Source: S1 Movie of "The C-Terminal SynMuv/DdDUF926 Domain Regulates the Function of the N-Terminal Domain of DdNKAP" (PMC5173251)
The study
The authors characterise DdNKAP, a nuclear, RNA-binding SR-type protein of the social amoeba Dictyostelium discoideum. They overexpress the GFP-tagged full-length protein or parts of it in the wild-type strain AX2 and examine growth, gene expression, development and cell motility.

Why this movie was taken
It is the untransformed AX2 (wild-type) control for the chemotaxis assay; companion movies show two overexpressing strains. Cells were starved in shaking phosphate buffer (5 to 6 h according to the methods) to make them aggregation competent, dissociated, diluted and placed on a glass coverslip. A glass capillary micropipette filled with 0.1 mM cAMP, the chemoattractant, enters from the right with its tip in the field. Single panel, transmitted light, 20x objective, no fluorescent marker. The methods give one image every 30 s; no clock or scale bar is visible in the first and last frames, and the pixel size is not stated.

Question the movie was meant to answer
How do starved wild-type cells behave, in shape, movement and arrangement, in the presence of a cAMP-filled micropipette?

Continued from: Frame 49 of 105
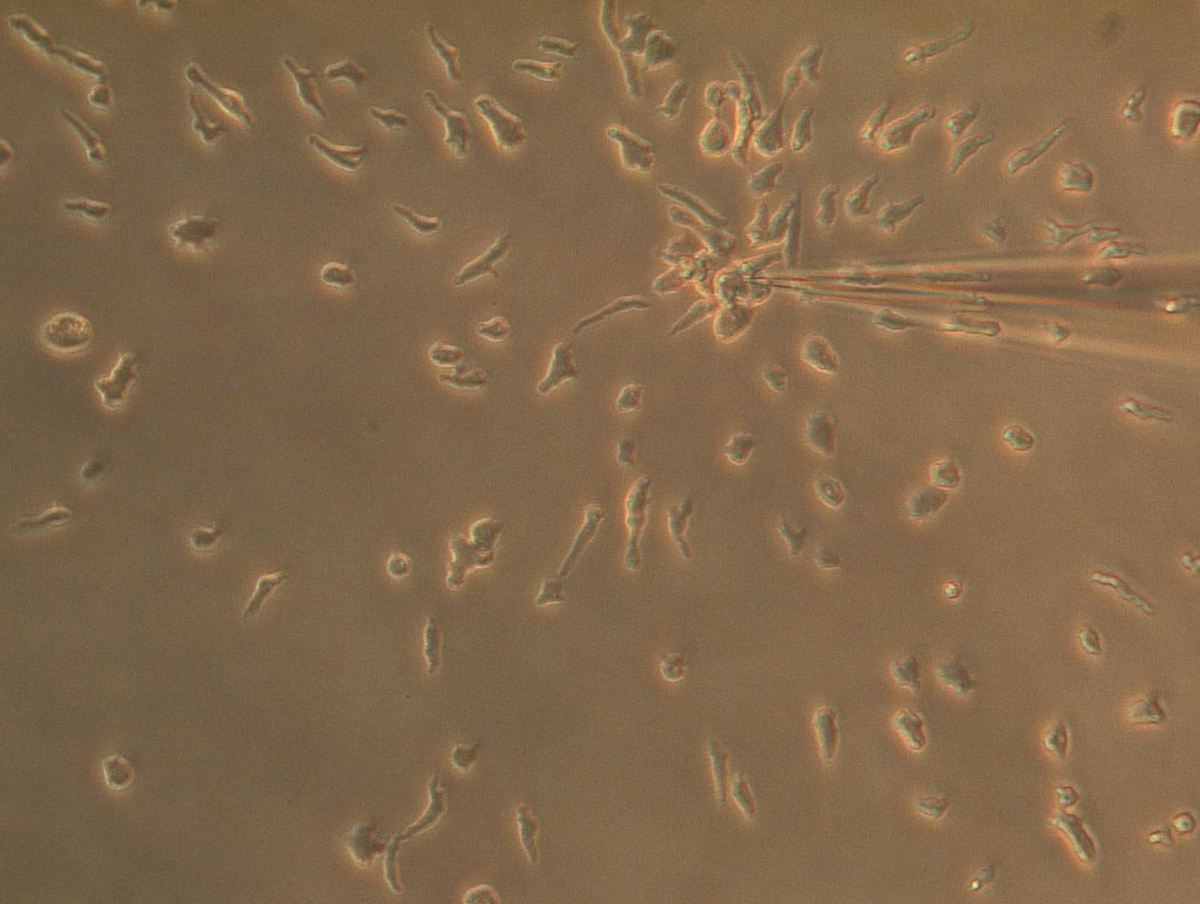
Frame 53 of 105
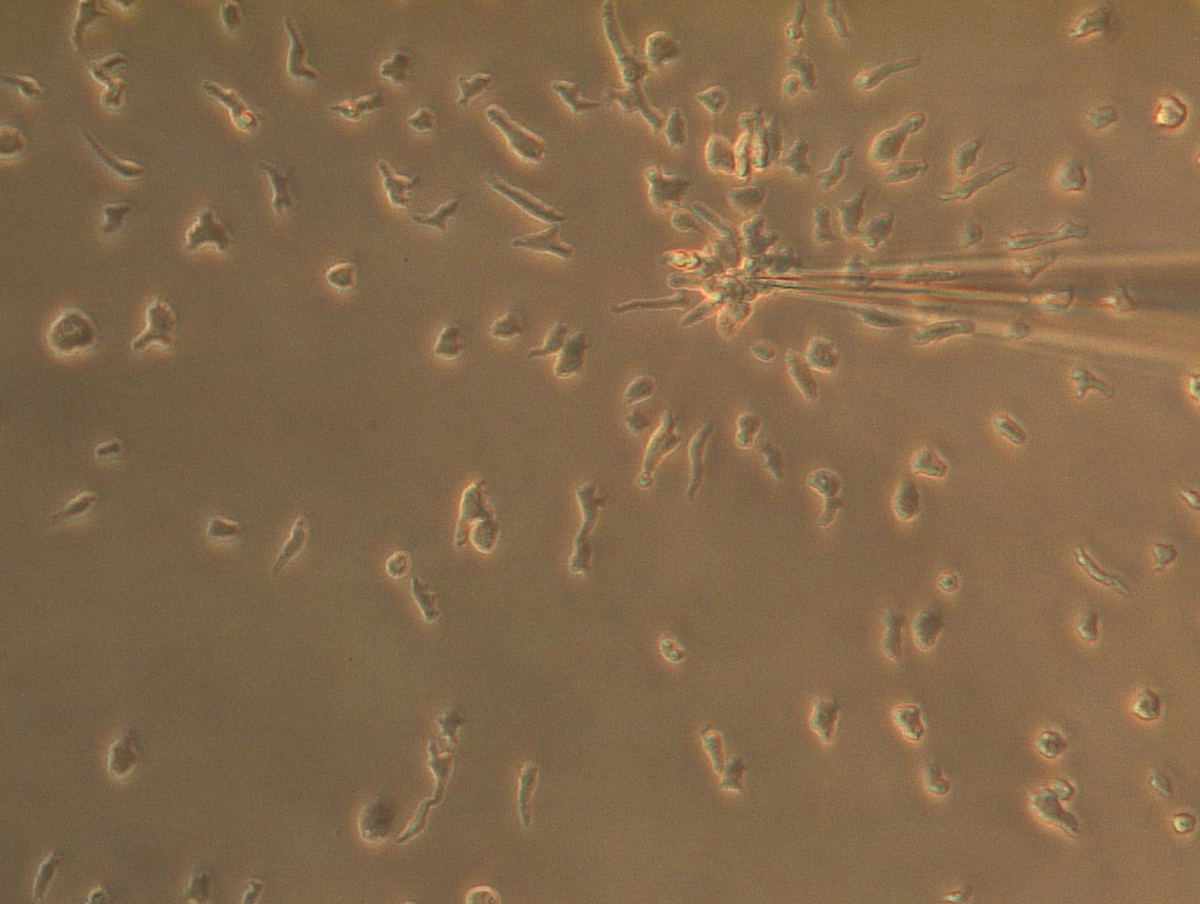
Recruitment now reaches some of the compact cells below the pipette that had lagged. Over about 2 minutes, one of them elongated, left the rounded cell it had sat beside and advanced to lie against another rounded cell nearer the shaft, which stayed put. Two slender cells to its left also ran sourceward, the leading one closing on two slow, compact cells. This supports the view that gaining polarity, rather than distance, sets when a cell responds.

Following continues, but in short files. The pair formed by the earlier sideways detour stayed joined as its leader shortened, so adhesion probably helps hold it. Left of the mound, a small cell stretched onto the rear of a blunt neighbour; because that path also led sourceward, it does not demonstrate relay. At lower left, cells still move head to tail, leaving a rounded body behind, whereas the upper-left chain has broken up.

The mound took in the long cell arriving from the left, whose trailing body still projects.

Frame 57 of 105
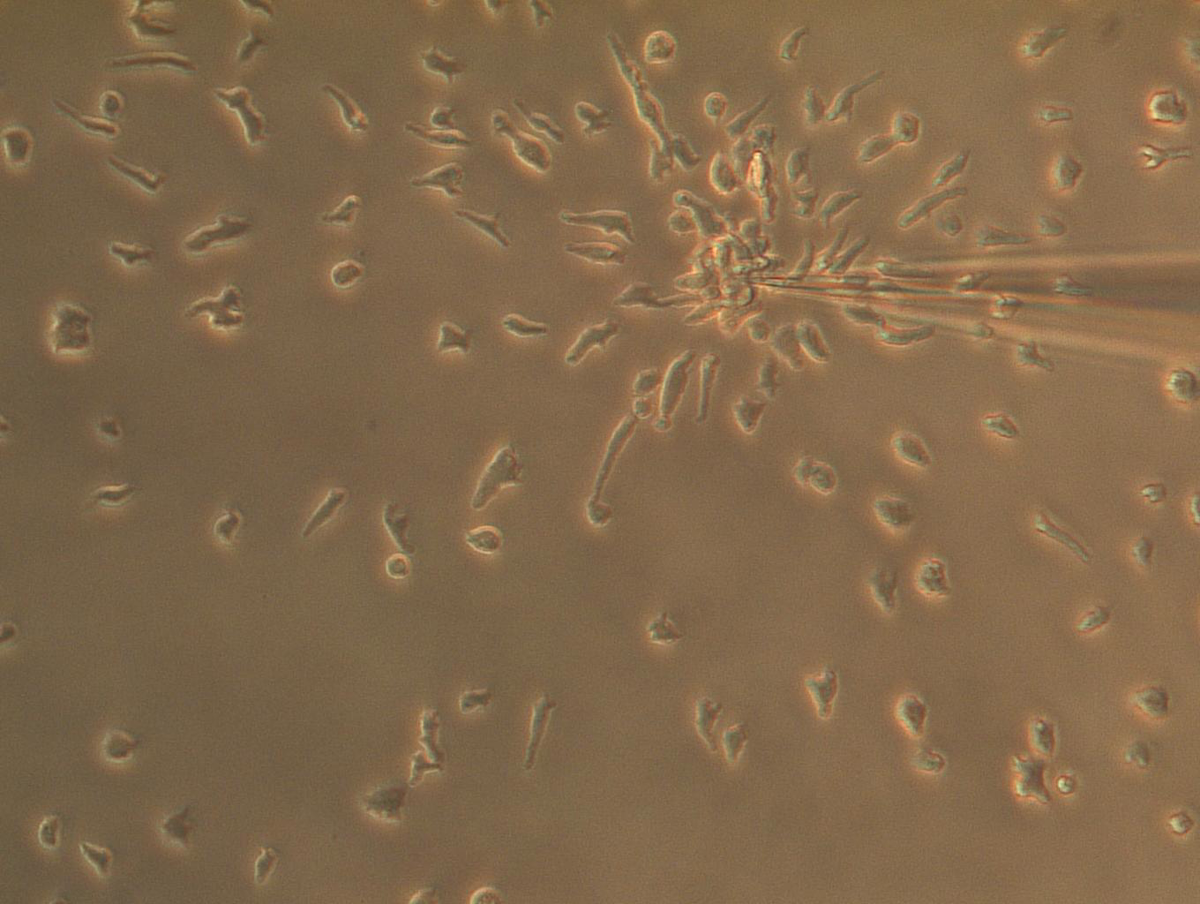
Recruitment is closing in from almost every side, and head-to-tail contacts keep forming while others come apart. Over about 2 minutes, a file of slender cells above and to the left of the tip advanced as a chain, and the blunt cell ahead of it stretched into the mound. Below the source, a long body thinned and brought its front to the rear of the slow, compact cells. Its rounded back end could be a contracting rear or a towed follower.

Left of the mound, a small cell parted from its blunt neighbour and overtook it, reaching the tail still projecting from the mound. The lower-left chain likewise lost its leading cell. Adhesion therefore seems too weak to fix cells into lasting streams, and the pipette gradient alone could explain most of these paths.

Just above the shaft, several blunt cells became slender and aligned toward the tip, probably as one actin-rich front came to dominate. Farther below, an elongated cell crawled away from a rounded partner that stayed put, so cells side by side still differ in responsiveness.

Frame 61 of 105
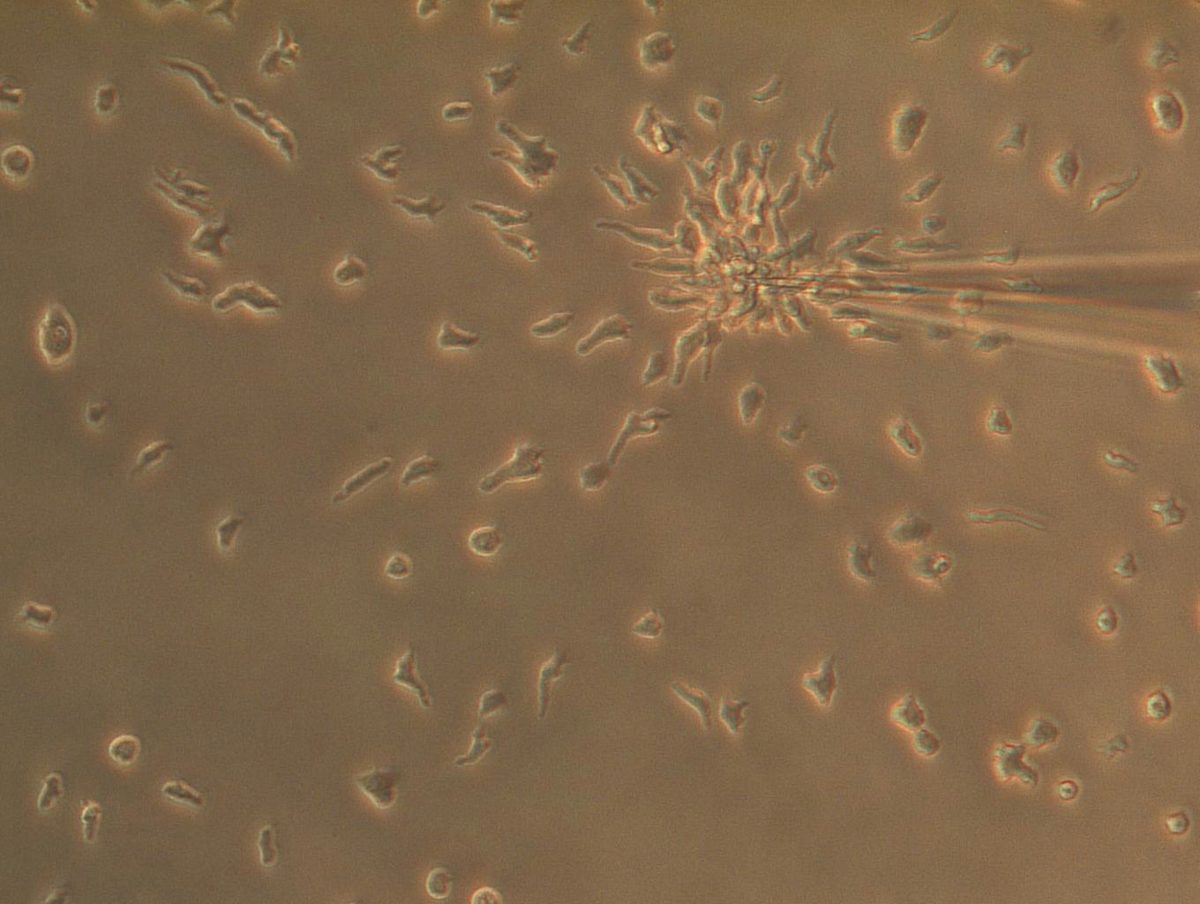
The amoebae packing against the source are now organised as a rosette, with elongated cells arrayed around the mound and pointing inward. Over about 2 minutes, the two slender cells just below it converged and attached, while others closed in from above and along the shaft. This radial order fits each cell keeping its actin-rich front up-gradient while crowding blocks further advance.

The file above and to the left came apart: its leading cells entered the mound, while its rear bunched into a rounded clump. Below, the long body lost contact with the compact cells, which moved on, and its front forked. A narrow neck still links it to its bulbous back end, leaving open whether that is a rear or a follower.

Recruitment continues farther out. Below the pipette, a small cell left its round partner and crept sourceward. At upper left, slender cells lined up into a longer head-to-tail file, possibly through relay and adhesion. The lower-left pair instead separated in different directions, so following remains temporary.

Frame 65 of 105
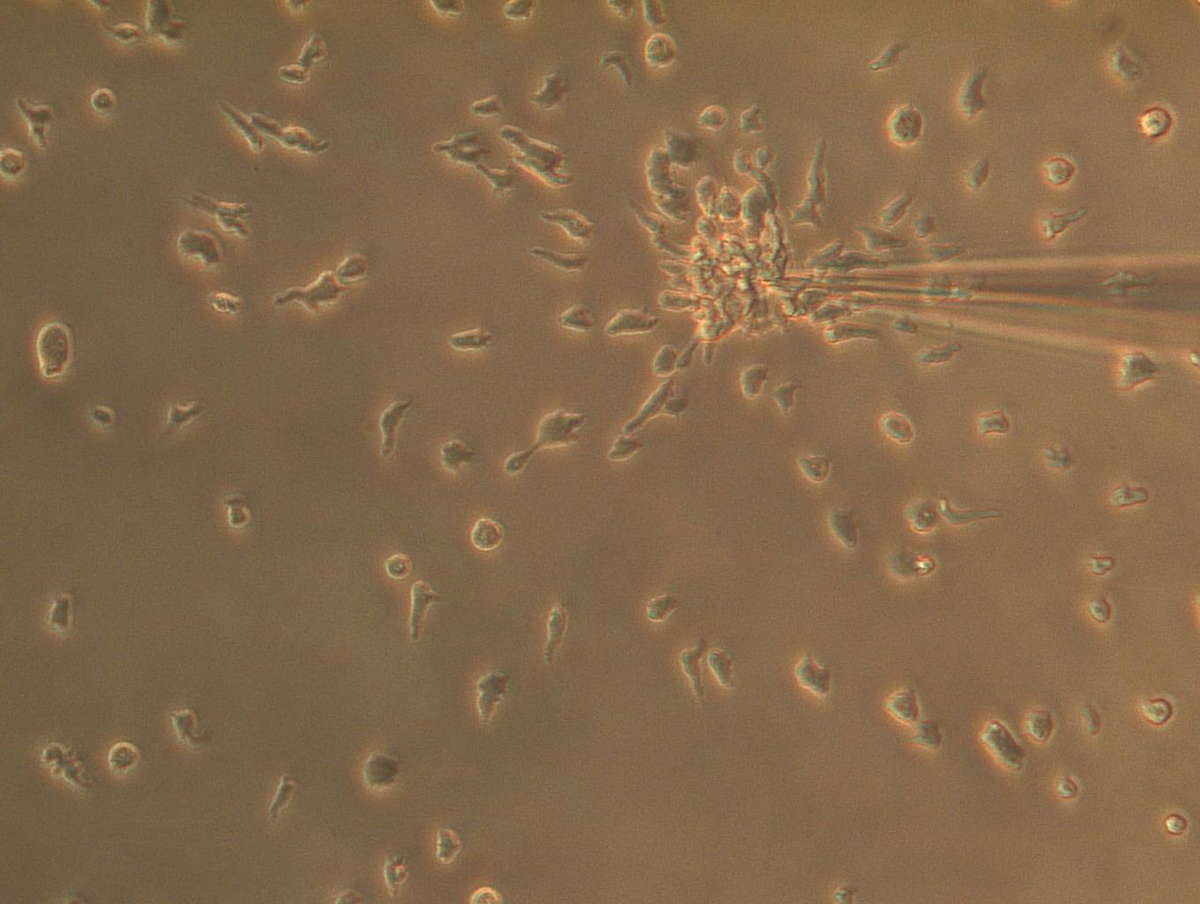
The rosette is tightening into a denser mound, its continuous footprint shrinking by about a quarter although cells keep arriving. Over about 2 minutes, many cells radiating from its left and lower edges shortened or were drawn inward, while those on top became blunter and overlapped. With the gradient holding them at the source, continued crawling and adhesion probably make them pile over one another.

The rounded clump above and to the left unpacked into a curved file whose front closed on the mound, then thickened again. Balling up was therefore a pause, not a loss of responsiveness.

Below, the bulbous end of the long body briefly separated, moved sourceward and came back up behind it. This favours a following cell over a contracting rear. A second, blunt body farther from the mound has stretched into a similar necked shape, with a small cell or rear at its trailing end.

Farther out, two slender cells caught up with a larger clump that was itself elongating sourceward. The upper-left file advanced but bunched, its rear cell sliding alongside the one ahead, so streams still do not last. Several rounded cells remain unrecruited.

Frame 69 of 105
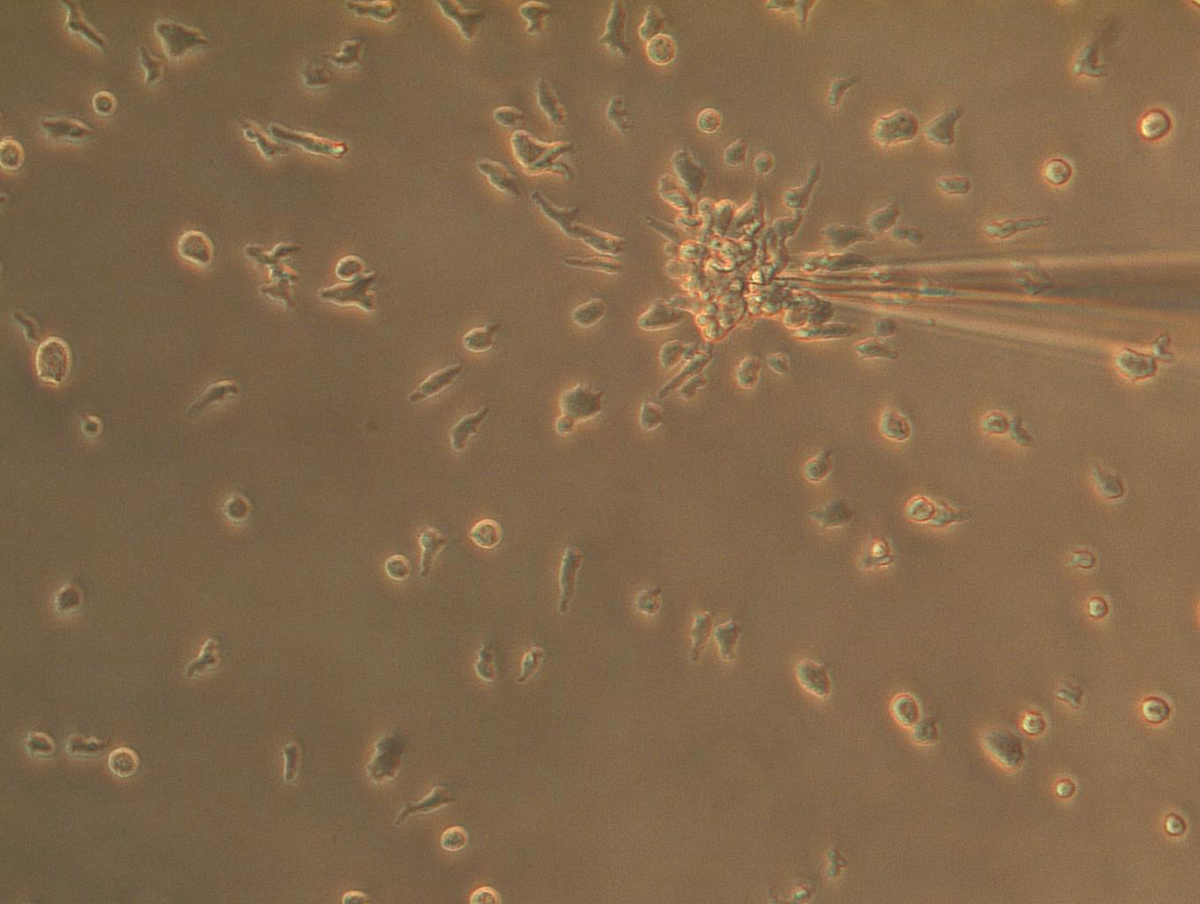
The amoebae have paused together. Over about 2 minutes, sourceward movement outside the mound fell by about a third, to its slowest near 33 to 33.5 minutes, and cells became blunter on average. Cells taking part on different sides of the source suggest a shared change in cAMP, although this movie cannot say whether it came from the cells or the pipette.

The mound's core changed little, but it absorbed loose outer files: the curved file above and to the left drew against it, and many central amoebae look round and overlapping, probably because crowding stops crawling and adhesion lets them stack.

Below, the long body came apart: its slender front stayed by the mound and its bulbous end became a rounded cell behind. In the second necked body, the small trailing cell came free, then rejoined the blunt front. Both therefore contained followers held by temporary adhesion.

To the upper left, a slender cell left the larger clump and reached the rear of another heading sourceward. Farther below, two cells that had met about 3 minutes earlier parted again after stretching sideways, so this was separation of adherent cells rather than division. Many rounded cells remain nearly stationary.

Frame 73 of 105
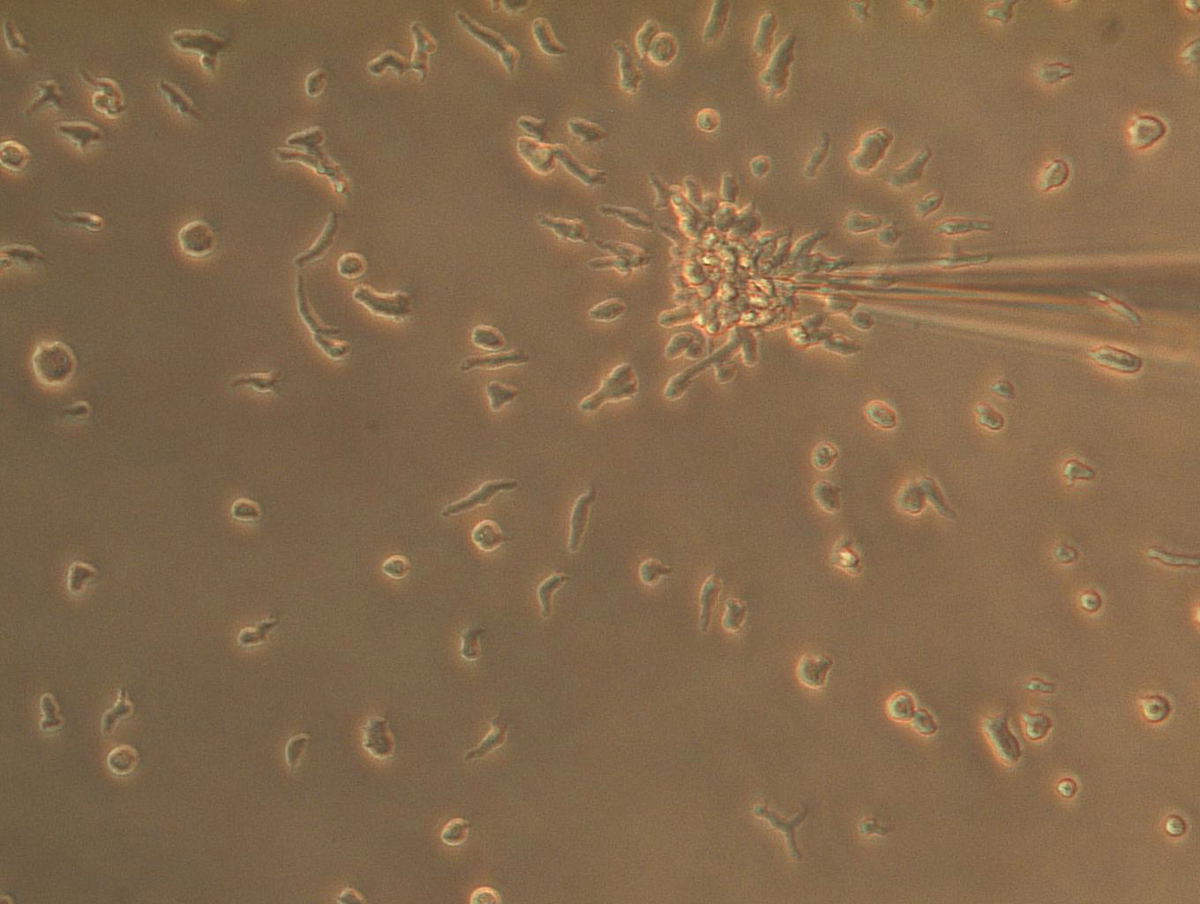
The amoebae have resumed their run to the source, with sourceward movement outside the mound about half again as fast as during the pause, so that slowing was temporary and reversible. At the same time, following draws some cells across the direct route, which strengthens the case for local attraction. Over about 2 minutes, the branched cluster far to the left of the mound stretched into a curved file running mostly sideways to the pipette gradient. A slender cell above nearly bridges it to a second clump. Neighbours' cAMP and end-to-end adhesion probably hold this line together, though relay is not shown directly.

Below the mound, the freed bulbous cell reached the tail of a slender cell and elongated behind it, forming a file into the mound. The nearby clump and its small partner again became one necked body, so contacts keep re-forming.

The mound did not simply keep compacting: its upper edge regained a fringe of radial cells as newcomers crowded in. The upper-left file broke into separate slender cells, still pointing sourceward. Farther out, a blunt cell elongated and left its round partner behind, again showing unequal responsiveness.

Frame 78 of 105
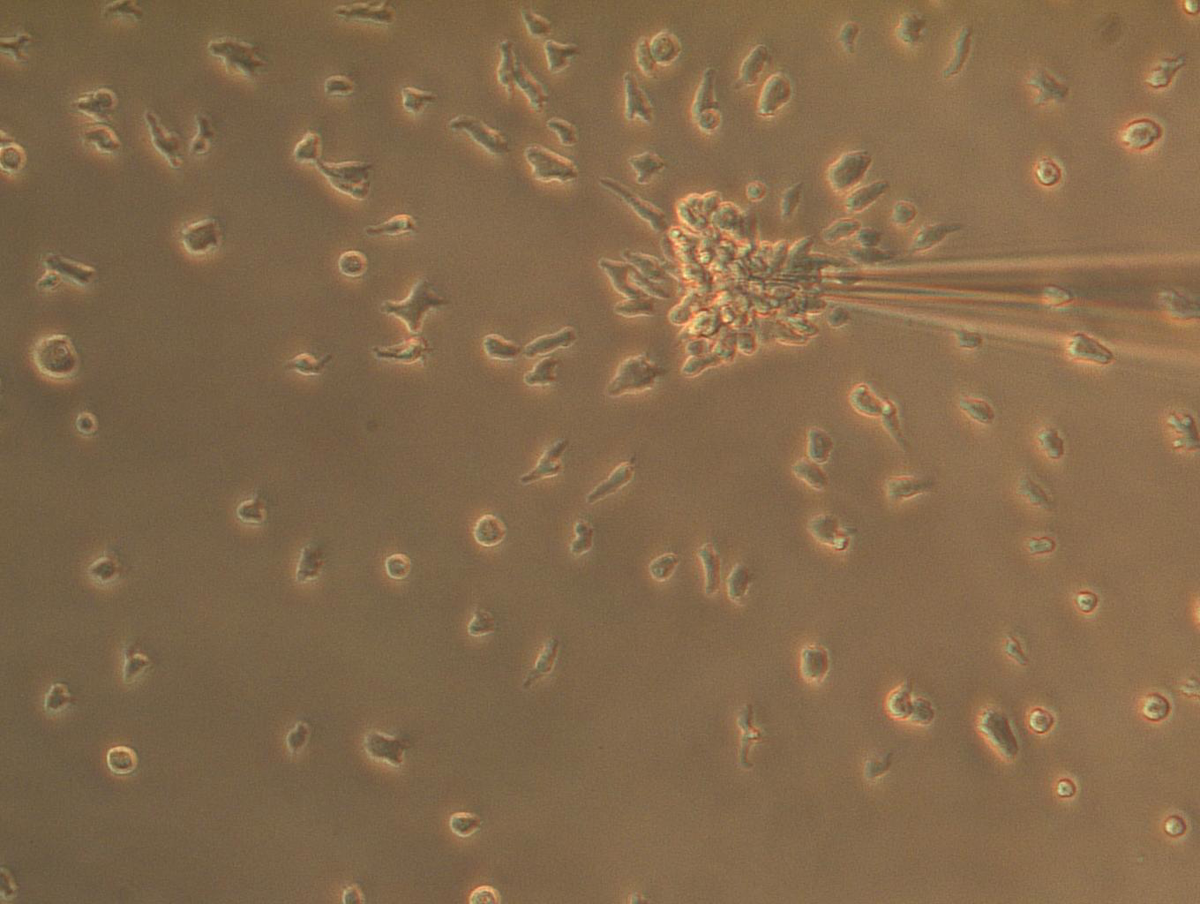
The amoebae are resuming compaction, while the sideways file that seemed to favour local attraction has proved short-lived. Over about 2.5 minutes, its upper slender cell broke away toward the source, and its lower part shortened and bunched beside a blunt neighbour that turned star-shaped. This weakens my earlier reading: the pipette gradient can reorient such cells, and brief adhesion may explain the line.

Above and to the left of the mound, a slender cell pulled out of a clump, stayed linked by a long, thin rear, then came free as its front reached the mound. Its front was probably advancing faster than adhesion let the rear release. Below the pipette, another slender cell left a rounded partner and attached behind an oval cell; the partner then elongated, so it was not unresponsive.

The mound's upper fringe and lower file shortened into it, while slender cells packed side by side against its left edge. Two cells farther below advanced sourceward past a round neighbour that still stayed put.

